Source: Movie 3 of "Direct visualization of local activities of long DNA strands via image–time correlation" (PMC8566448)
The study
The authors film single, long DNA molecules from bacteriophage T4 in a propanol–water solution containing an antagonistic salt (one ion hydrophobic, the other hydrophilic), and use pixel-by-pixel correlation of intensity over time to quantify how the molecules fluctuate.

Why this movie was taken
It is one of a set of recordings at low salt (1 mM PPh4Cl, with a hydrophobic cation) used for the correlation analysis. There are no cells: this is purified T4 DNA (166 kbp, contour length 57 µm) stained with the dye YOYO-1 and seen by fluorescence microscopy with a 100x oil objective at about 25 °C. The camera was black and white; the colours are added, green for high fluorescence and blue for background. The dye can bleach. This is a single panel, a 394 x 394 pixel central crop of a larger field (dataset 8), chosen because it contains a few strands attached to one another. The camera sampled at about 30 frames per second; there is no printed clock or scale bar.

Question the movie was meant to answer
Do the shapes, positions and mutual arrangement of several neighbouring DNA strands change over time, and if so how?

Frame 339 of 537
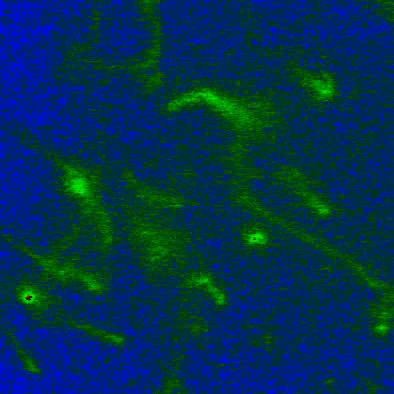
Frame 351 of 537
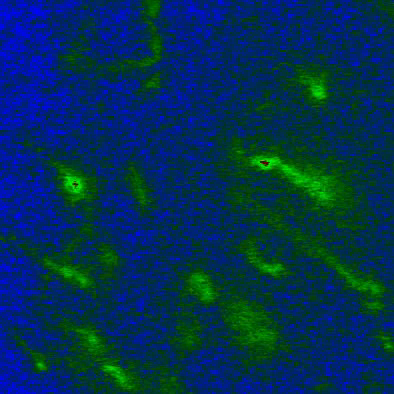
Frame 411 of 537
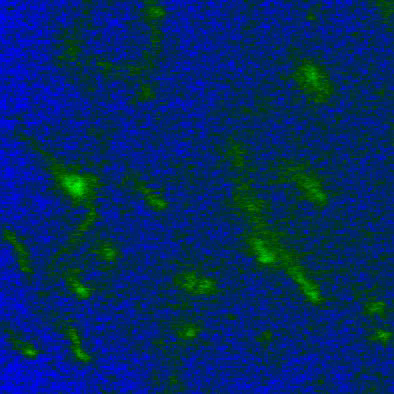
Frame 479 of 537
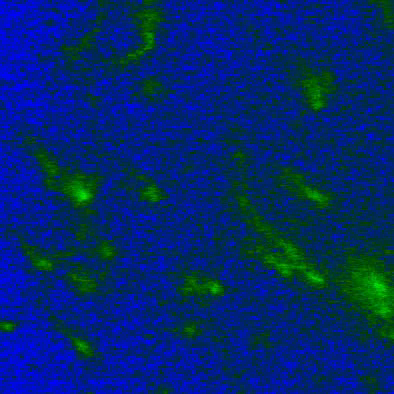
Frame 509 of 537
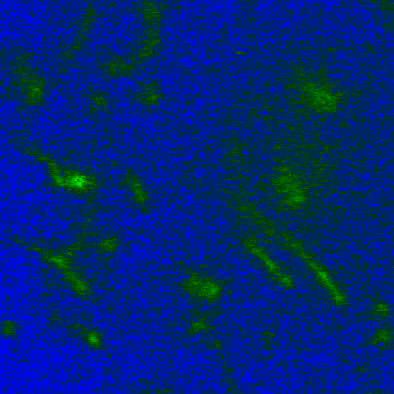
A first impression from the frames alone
A new DNA spot appears and stays put for the rest of the movie where a strand used to end. Seen: early on, the strand beside the patch ends down and right of the patch, and a limb still reaches about the same point at frames 307, 322 and 339. At frame 351 the limb is largely gone and a separate small spot lies at that end. It is there in every later sheet frame (353 to 537), shifting only slightly while flow passes. The notes never mention it. Inference: the limb was held at its far end too, then parted and recoiled onto that anchor. Alternatively, the diffuse cloud crossing at 337-339 left a piece of DNA behind, which would be a lasting capture, something the notes say they could not find. Either reading matters: one is a missed break with a surviving downstream stub, the other the only candidate for durable attachment.

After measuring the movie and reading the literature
Tethered DNA strand snaps, leaving an anchored stub
A DNA strand held at two points parts within about a tenth of a second, and its far piece shrinks into a small spot that stays at the old attachment point for the rest of the movie.

The finding is real, and the reader's first explanation, a strand that parted and left a stub, is the better one. This is one event. What cut the strand cannot be tested here, nor whether it was one duplex or two molecules stuck together.

A DNA limb runs from the compact patch to a point at its lower right. It is intact through frame 341, thins near the patch at 342, and at 343 has parted: a bright dot sits at the far end while the upper half is drawn into the patch. By 346 the gap is empty. The spot is therefore born at 343, not 351.

The limb box loses about 22 thousand units and the spot box gains 9.6. No placebo time elsewhere in the movie gives steps as large. A check went against a stronger claim: the patch's gain, and the nearly unchanged total, are within ordinary fluctuation, so I do not claim that signal is conserved. The cloud that overlapped the limb at 333-336 had moved off by 338-340, leaving the limb intact and its end no brighter; capture is unlikely.

The end point was an attachment early on: averages of frames 1-205 show a strand ending or kinking there. Afterwards the spot is found in 195 of 195 frames above a level that control windows pass in 0-8%, scattered by about 4 pixels (0.6 µm), without drift.

It is ordinary for these recordings. Two other strands in this movie part at frames 326-328 and 333-335. Of three other movies opened, chosen because the paper mentions disconnection or junctions, Movies 7 and 2 part in mid-strand and leave lasting spots at both ends, with signal moving from middle to ends; Movie 9 instead loses its upper end and shrinks onto the lower.

The paper does not mention this event in Movie 3, but its Fig. 13, state D, shows the same thing and describes two shorter strands; Figs 6 and 16 show other disconnections. The likely cause, inferred only, is light: 1 µM YOYO-1 under a 365 nm mercury lamp, a dye known to break T4 DNA when illuminated. Drag from the passing cloud may have helped.

In sum: a correct observation of one more break between two held points, of a kind the source paper already shows, and no evidence of durable capture.

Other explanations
1. Capture of a piece from the passing cloud (~4%). For: a cloud overlaps the limb at 333-336. Against: it separates to the right at 337-340 while the limb remains, with no compact bright spot at the end in 338-342; the spot grows only as the limb disappears. 
2. Old fixed spot merely uncovered (~3%). For: an attachment existed and strands ended there. Against: the spot box rises 2.4-fold at parting, a step never matched at placebo times. 
3. Artefact of focus or display (~1%). Against: nearby strands stay sharp and the change is local. 
Within the parting explanation: two sticking molecules came apart rather than one duplex being cut (~20%). For: several strands cross near the patch and limb brightness varied. Not excluded by one-colour images.

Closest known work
Nearest: PMC8566448 (source, opened): same break and recoil between two fixed points, Fig. 13 state D; differs only in movie and strand. 
PMC5561226 (opened): real-time double-strand breakage of single YOYO-1-stained T4 DNA under light; same DNA and dye, molecules in solution rather than held at two points. 
PMC4705684 (opened): YOYO-1-stained T4 DNA cut within 10 s of 488 nm light in nanoslits; notes that large tethered DNA is easily broken by photocleavage. 
PMC6868158 (opened): photo-induced cleavage of YOYO-1-stained lambda DNA. 
Left as new: only that this particular break, unmarked in Movie 3, exists.

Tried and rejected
Signal conservation as proof of breakage: rejected; the constant sum and the patch gain are within placebo fluctuation. Vane test (spot sway with neighbouring free ends): x correlation 0.36 with the nearest stub against a shift null of -0.42 to 0.35, y -0.07, other references 0.02 to 0.16; no usable result. Isolated-spot detector fired on earlier strands. Cloud tracker jumped to another object at 337. Limb-tip tracker picked up neighbouring strands. Literature searches on recoil of doubly held stained DNA gave no closer match.

